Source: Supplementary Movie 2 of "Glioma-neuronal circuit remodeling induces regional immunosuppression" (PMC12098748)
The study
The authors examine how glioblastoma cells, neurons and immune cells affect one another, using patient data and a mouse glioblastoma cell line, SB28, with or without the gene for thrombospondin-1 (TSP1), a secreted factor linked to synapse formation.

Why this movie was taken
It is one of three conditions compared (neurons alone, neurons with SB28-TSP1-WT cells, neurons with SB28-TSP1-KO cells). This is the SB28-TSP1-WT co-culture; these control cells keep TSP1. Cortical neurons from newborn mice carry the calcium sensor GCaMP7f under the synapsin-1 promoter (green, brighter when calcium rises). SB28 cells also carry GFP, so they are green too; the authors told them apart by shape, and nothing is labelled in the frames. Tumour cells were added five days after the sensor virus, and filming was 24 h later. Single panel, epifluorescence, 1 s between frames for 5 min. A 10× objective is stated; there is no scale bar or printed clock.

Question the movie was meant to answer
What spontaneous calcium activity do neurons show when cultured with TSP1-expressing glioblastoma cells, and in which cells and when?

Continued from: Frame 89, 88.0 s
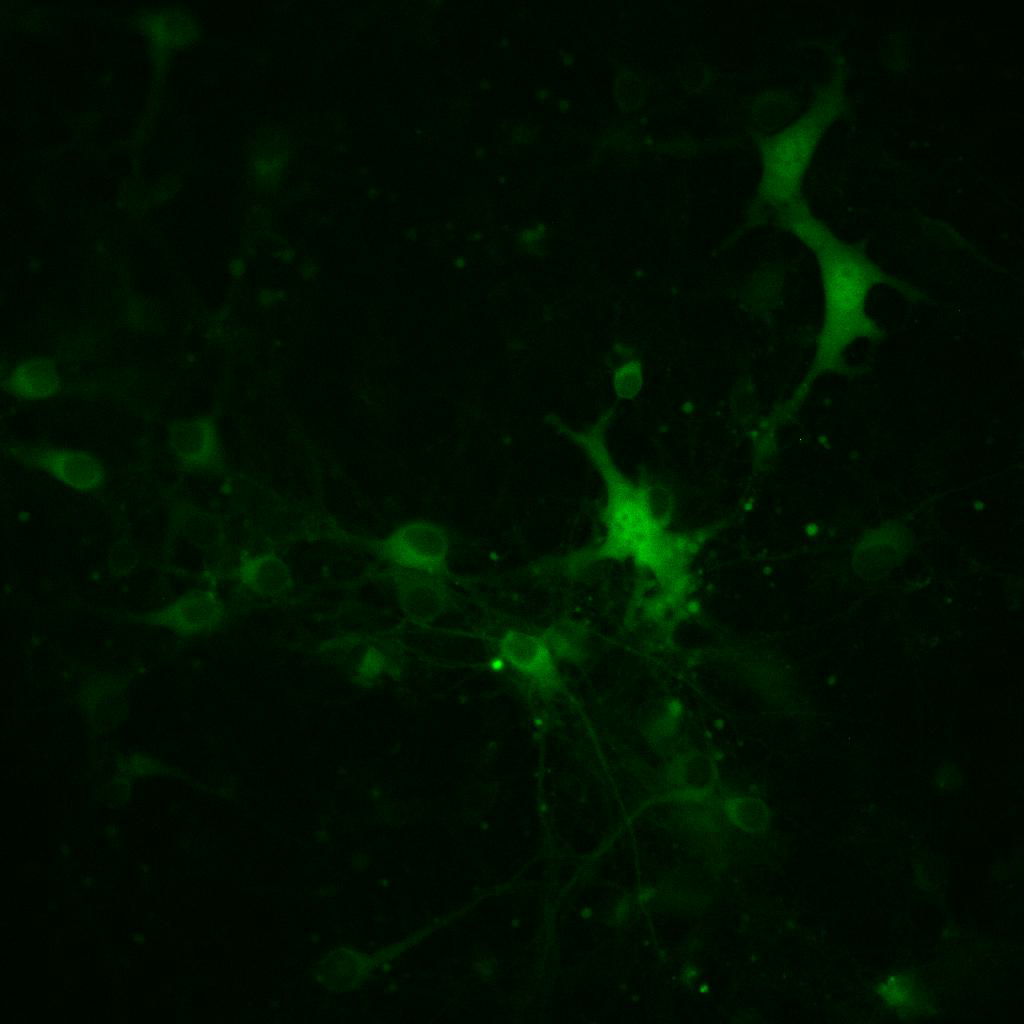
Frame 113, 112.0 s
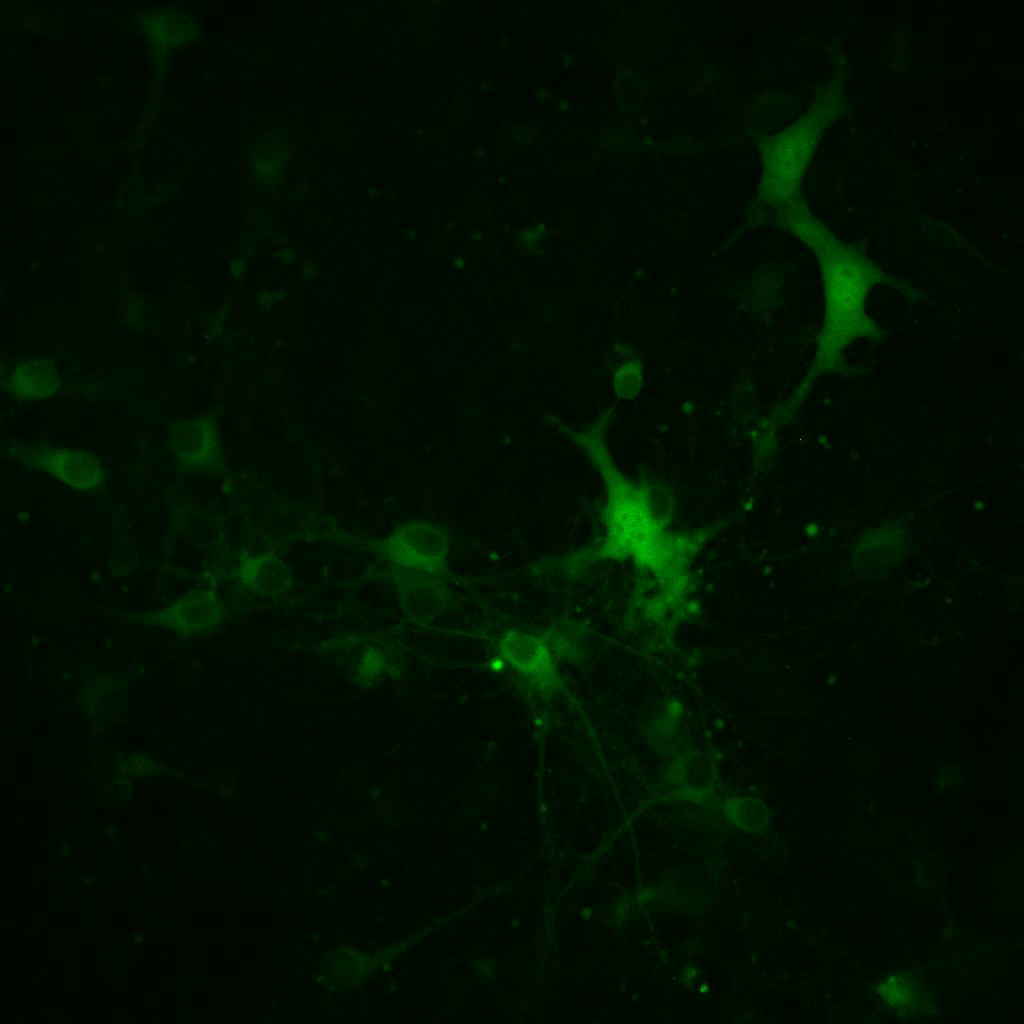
The network stays silent, with no fourth shared rise by 112 s. About 40 s have now passed since the third burst began, well beyond the earlier 24 and 28 s intervals. The large soma on the mesh side of the central tumour cell carried a calcium tail of about 10 s after each burst and shows none here, so no full burst slipped by. This weakens the loosely paced cycle I proposed. Synapses have probably recovered already, so the longer wait may reflect a lack of chance firing strong enough to ignite the ensemble, or more inhibition. Slower cellular adaptation could also hold the network back, as proposed for other cortical cultures with silent intervals of tens of seconds (PMC3795681).

The out-of-focus cell beside the central tumour cell's ragged edge ends its plateau at about 92 s and is at rest by 96 s, and the star-shaped cell has also switched off. Neither recruits the burst neurons. They may be neurons too weakly coupled to ignite the ensemble, or may not be neurons at all.

The mid-mesh and teardrop-shaped neurons keep a steady signal, as does the tumour cells' GFP.

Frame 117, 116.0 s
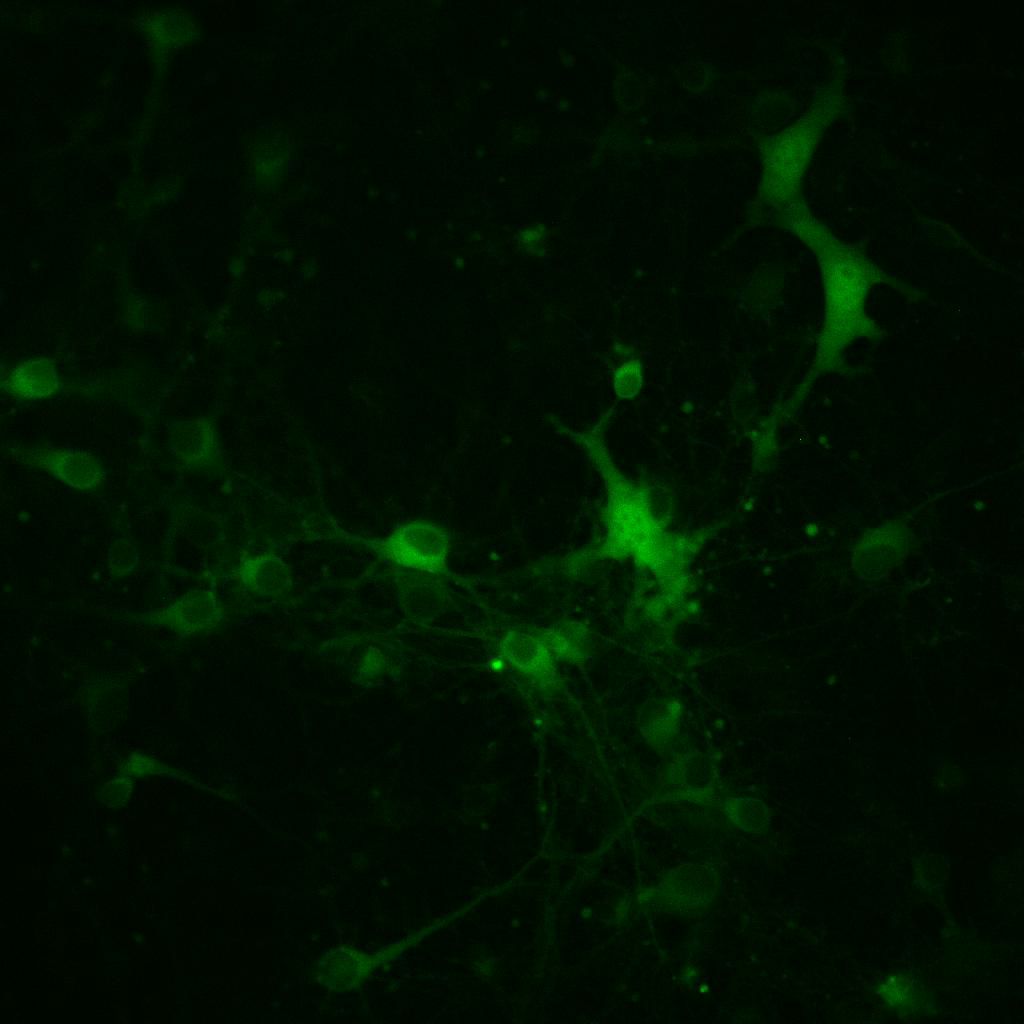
The network fires a fourth synchronous burst, about 41 s after the third, so the longer silence was a delay and not a loss of bursting. Between 112 and 113 s, calcium rises in largely the same ensemble: the large soma on the mesh side of the central tumour cell, the one across from it, the far neuron with the long process, and the small soma at the tip of the tumour cell's long process. Neurons beside the joined tumour cells join again, but less strongly than in the third burst. The core wiring therefore probably persists while the trigger and the spread vary. Intervals of 24, 28 and 41 s lengthen, but three are too few to separate chance ignition from slow fatigue or light stress.

Fine neurites peak at 113 s, including some that appear to run along the tumour process, then clear by 115-116 s while the large soma stays raised. As in the second burst, many somata peak one frame later, at 114 s: the large soma, the far neuron, the paired small somata at the culture's edge and the soma tucked against the mid-mesh neuron. The shared shift probably means that the 113 s frame fell early in the burst, and does not mark late joiners. The mid-mesh and teardrop-shaped neurons again barely respond.

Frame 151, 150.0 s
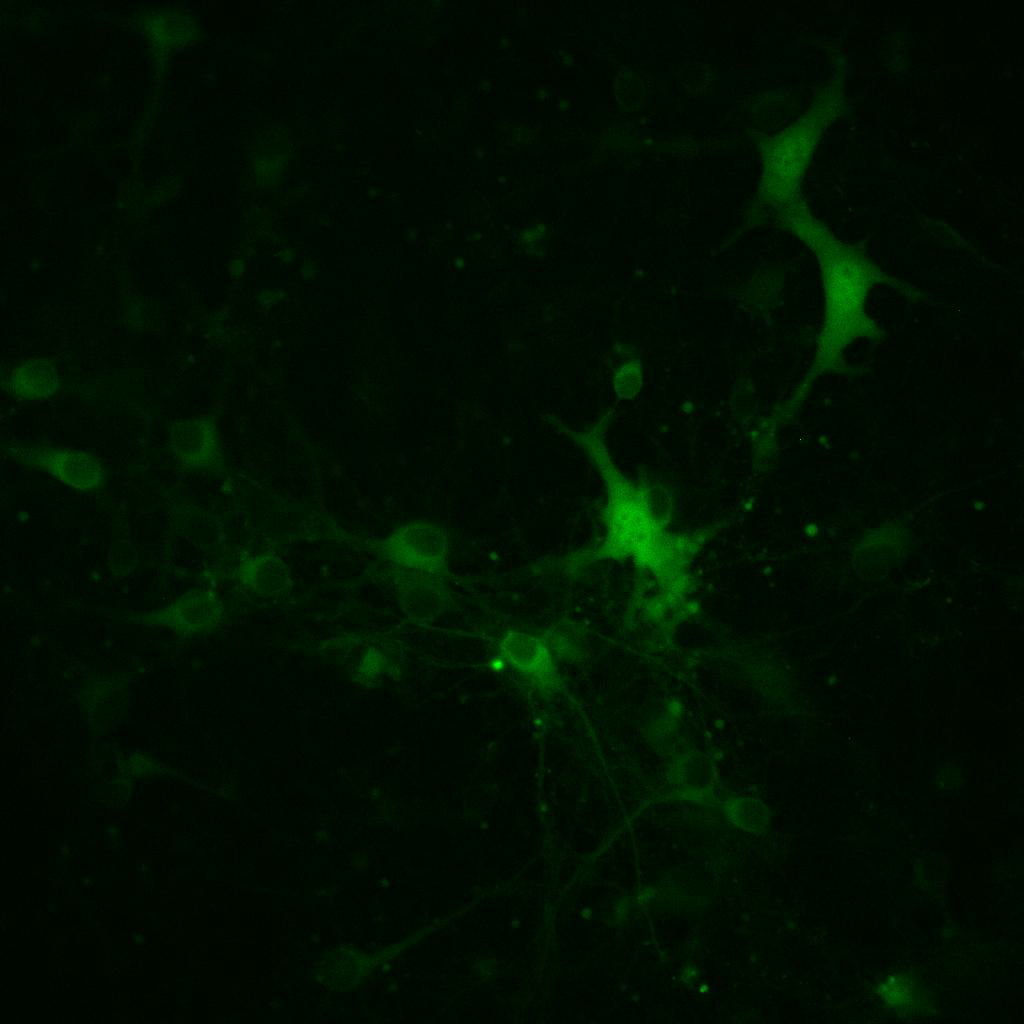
The network recovers from its fourth burst and stays quiet, as its neurons pump out or sequester their calcium load. The far neuron with the long process and the paired small somata near the culture's edge lose most of their extra signal by 122 s, and the soma tucked against the mid-mesh neuron and the large soma on the mesh side of the central tumour cell follow at about 124 s. The large soma shows no renewed tail, so no other full burst occurred. The silence, about 37 s since burst onset, is still within the previous 41 s interval.

The out-of-focus cell beside the central tumour cell's ragged edge has a fifth plateau from about 120 to 131 s and starts a sixth at about 147-149 s, still on at 150 s. The plateaus so far last some 8-11 s and begin 23-38 s apart, so this cell behaves as a slow, irregular oscillator. The one starting at 120 s comes 7 s after a burst, but the one near 148 s follows no recent burst, so bursts are not required to trigger it. The star-shaped cell beside the far neuron's long process also has a plateau, at about 124-131 s. The mid-mesh neuron and tumour GFP stay nearly constant.

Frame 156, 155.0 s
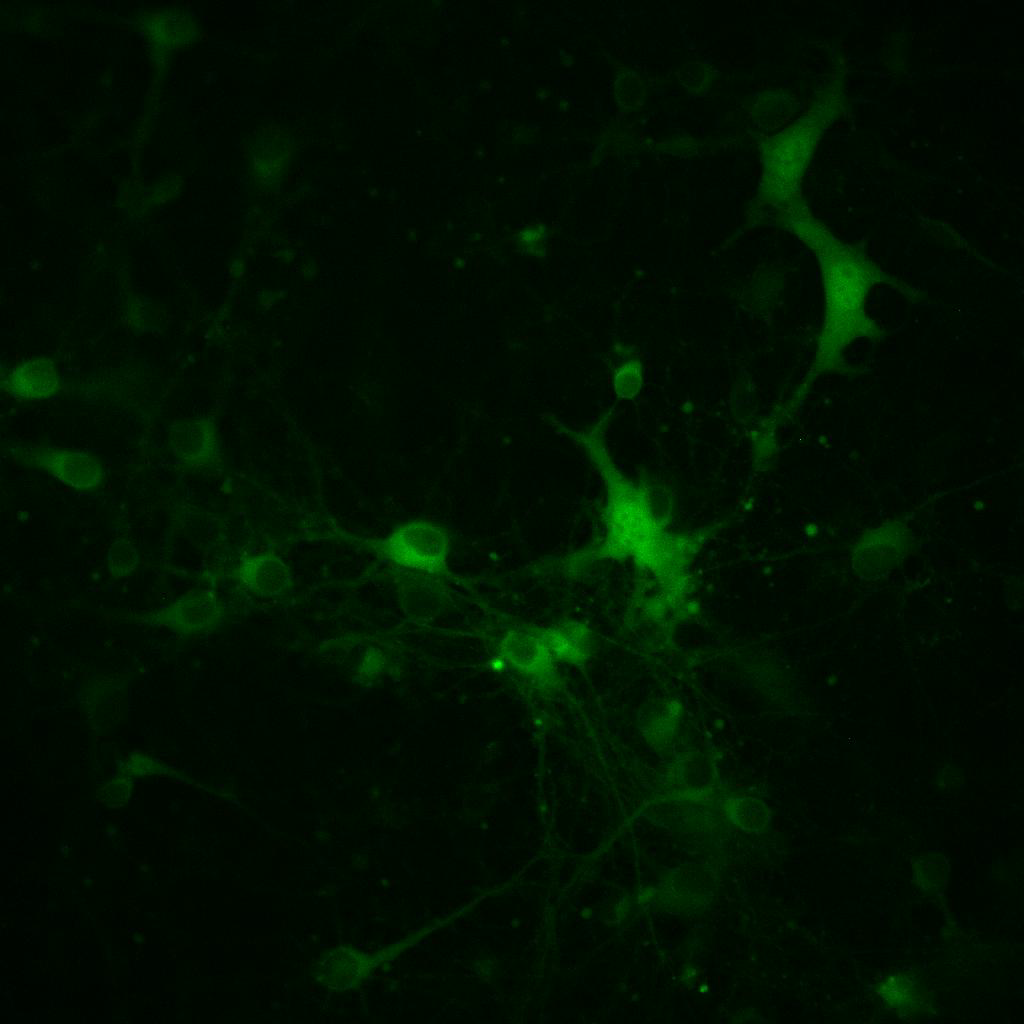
The network fires its fifth synchronous burst, about 39 s after the fourth. The fourth interval does not extend the earlier lengthening (24, 28, 41, 39 s), which weakens steadily growing fatigue or light stress, although a shift to a slower pace remains possible.

This time the camera probably caught the onset: at 151 s, calcium is already slightly raised in the large soma on the mesh side of the central tumour cell, the far neuron's long process and small somata beside the joined tumour cells. All peak at 152 s, so the early rise is widespread. The small soma at the tip of the tumour process has made about a third of its rise by then, and the soma tucked against the mid-mesh neuron under a tenth; this could be recruitment order, but one frame cannot establish a leader. The neurons beside the joined tumour cells are strongly recruited, as in the third burst, and fine neurites again dim first, by 153 s.

The ragged-edge cell was already in its plateau when this burst began. All four earlier bursts began while it was quiet, so its plateau is not needed for ignition and the overlap is probably coincidence. The mid-mesh and teardrop-shaped neurons barely respond, and tumour GFP stays steady.

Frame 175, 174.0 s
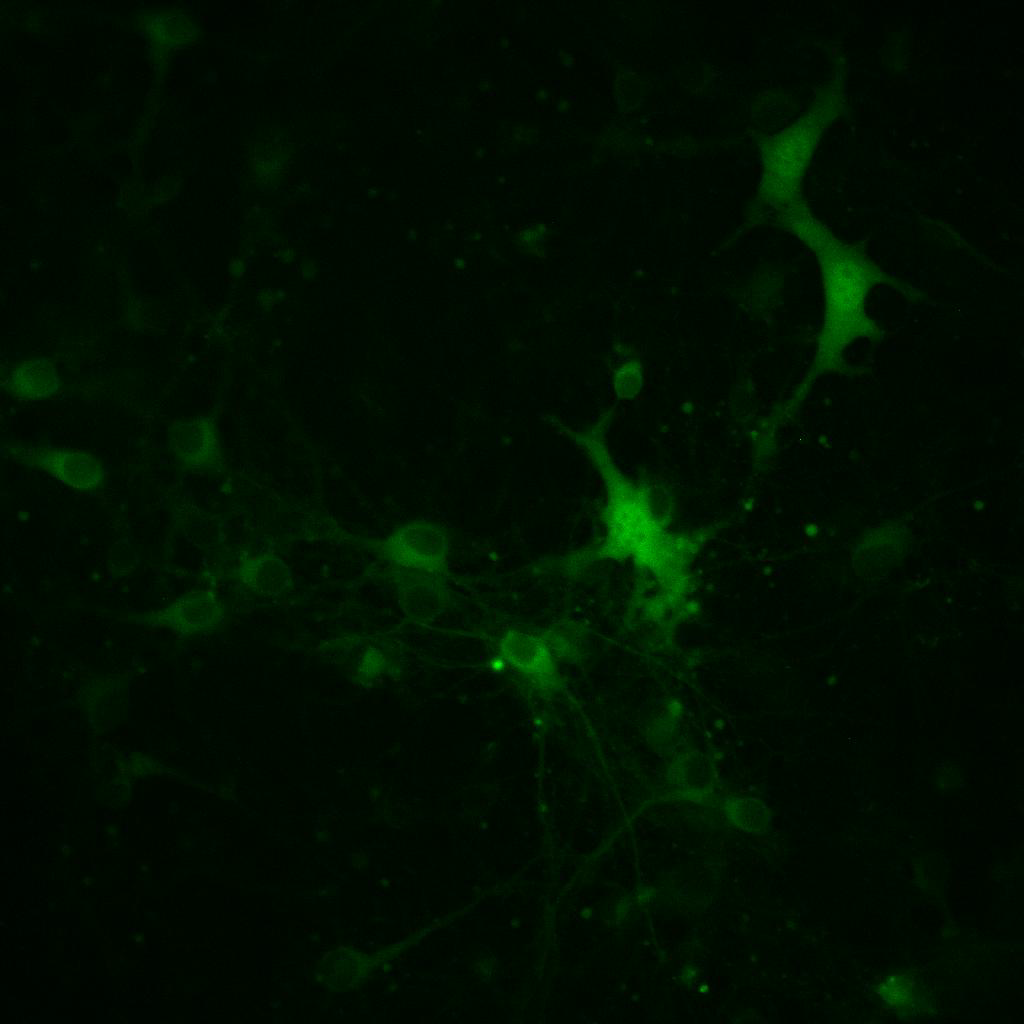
The network recovers from its fifth burst and stays quiet, as the recruited neurons extrude or sequester their calcium. The soma tucked against the mid-mesh neuron loses most of its extra signal between 155 and 158 s and is near rest by 161-164 s, while the far neuron with the long process also fades early. The large soma on the mesh side of the central tumour cell reaches about a tenth of its rise by 163 s, within 2 s of the tucked soma and the one across from it, so its clearance is ordinary for this ensemble.

The silence says little about pacing yet: only 23 s have passed since this burst began, less than the shortest previous interval. The out-of-focus cell beside the ragged edge ends its plateau at about 159 s, is at rest by 163 s and does not return, so this burst is not followed by a new plateau in that cell.

The mid-mesh neuron keeps its signal, and a thin process apparently leaving it stays visible while other neurites dim. This fits high sensor expression or raised resting calcium throughout that cell. Tumour GFP is steady.

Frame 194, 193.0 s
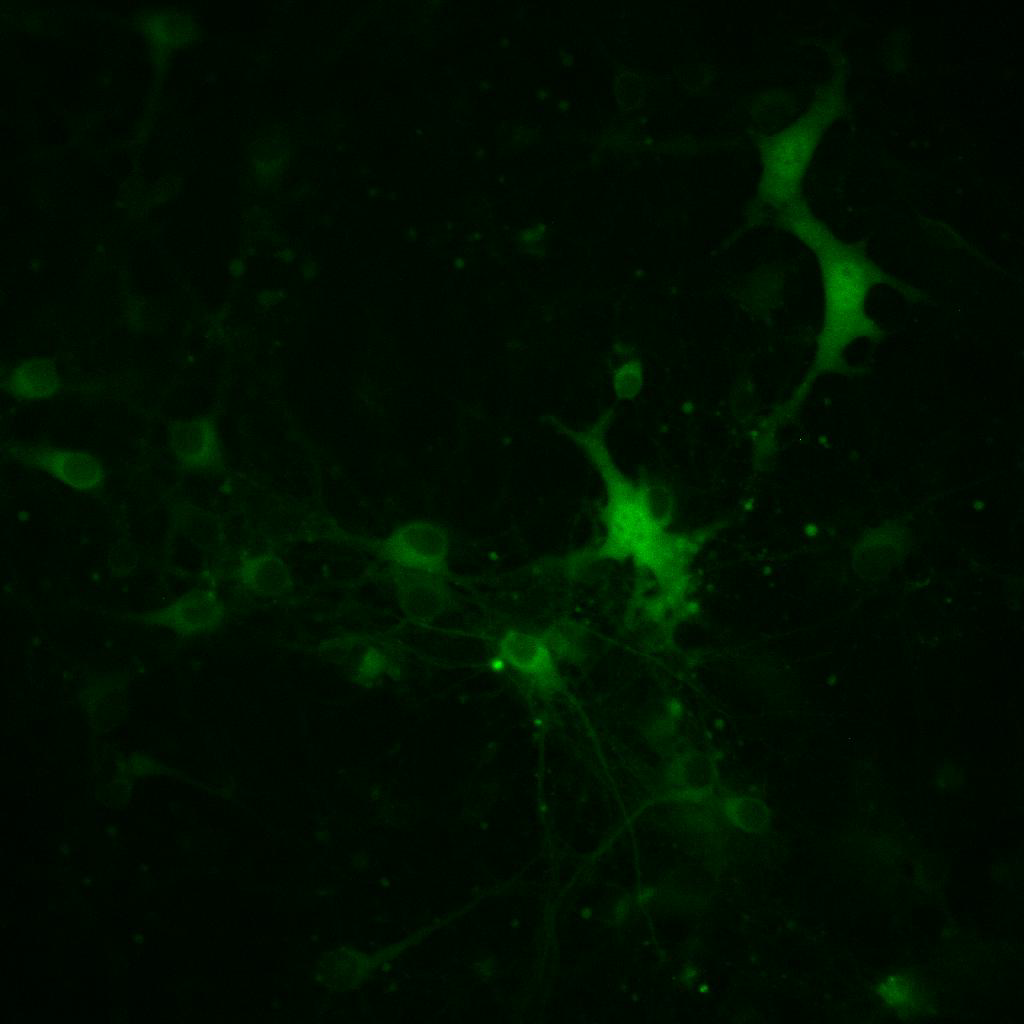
The network stays silent, with no sixth shared burst by 193 s. About 42 s have passed since the fifth burst began, matching the longest earlier interval (41 s). The large soma on the mesh side of the central tumour cell stays at rest with no new tail, so no full burst was missed. The slower pace since the third burst therefore persists. Depressed synapses have probably had time to recover, so the ensemble may be waiting for a strong enough trigger, or slower adaptation may still hold it back; light stress is also possible.

The out-of-focus cell beside the tumour cell's ragged edge has another plateau: it rises within about 3 s from 180 s, stays high for roughly 9 s and is nearly back to rest by 193 s. Burst neurons do not join. This one starts about 29 s after a burst, so the cell can activate with no network event shortly before it. The star-shaped cell is also active, from about 189 s, and a further diffuse cell close to it begins brief plateaus at about 188 s. The slow activity therefore belongs to several cells, each on its own timing.

The mid-mesh neuron and tumour GFP stay steady.

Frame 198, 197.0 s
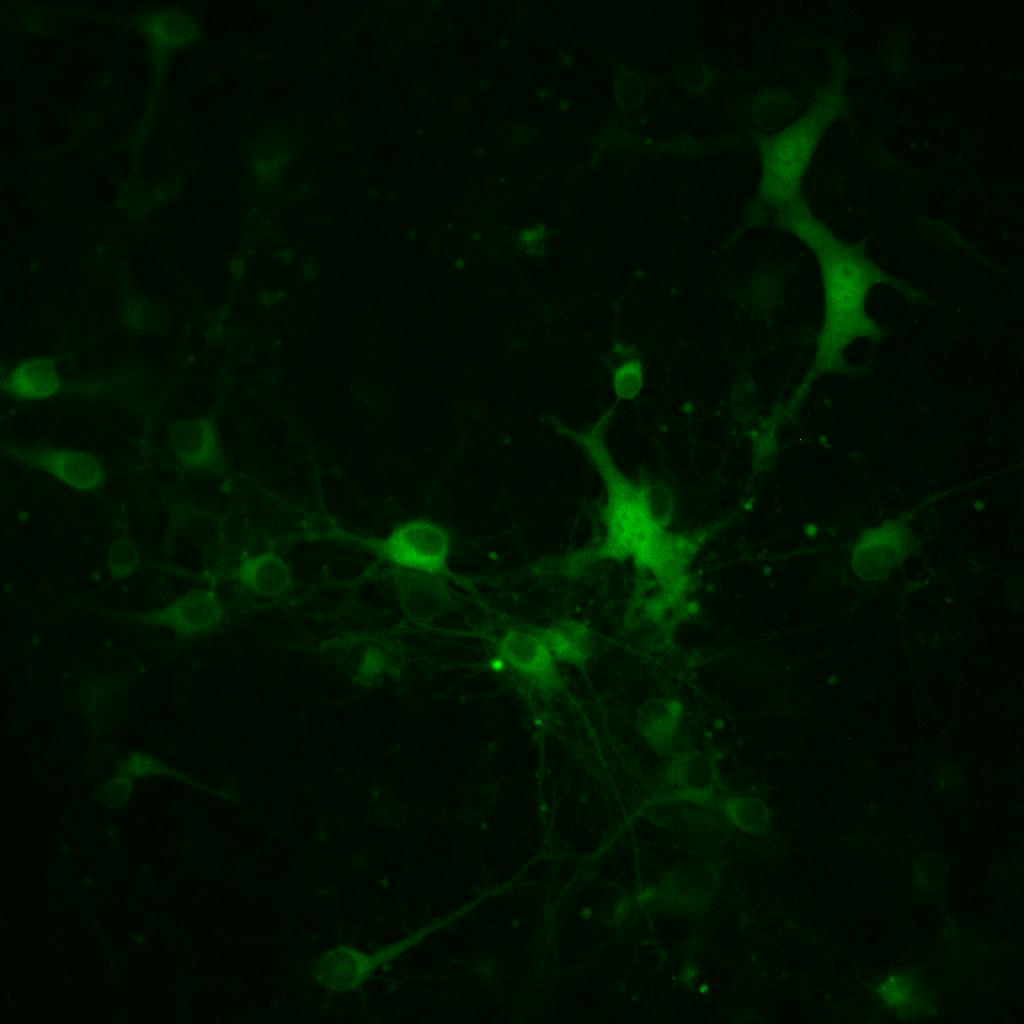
The network fires a sixth synchronous burst, about 42 s after the fifth. Between 193 and 194 s calcium rises in largely the same ensemble: the large soma on the mesh side of the central tumour cell, the one across from it, the far neuron with the long process, and the small soma at the tumour process's tip. The last three intervals (41, 39, 42 s) are similar, which weakens my idea of waiting for a chance trigger. A slower but fairly regular recovery of synapses or excitability now seems more likely, though three intervals are few.

Fine neurites dim markedly by 195 s, while the large soma is still raised at 197 s. The soma tucked against the mid-mesh neuron is bright at 194-195 s. The dim neuron touching the large soma barely responds, so proximity alone does not ensure recruitment; weak coupling or poor sensor response could explain this. The mid-mesh neuron and tumour GFP stay nearly steady.

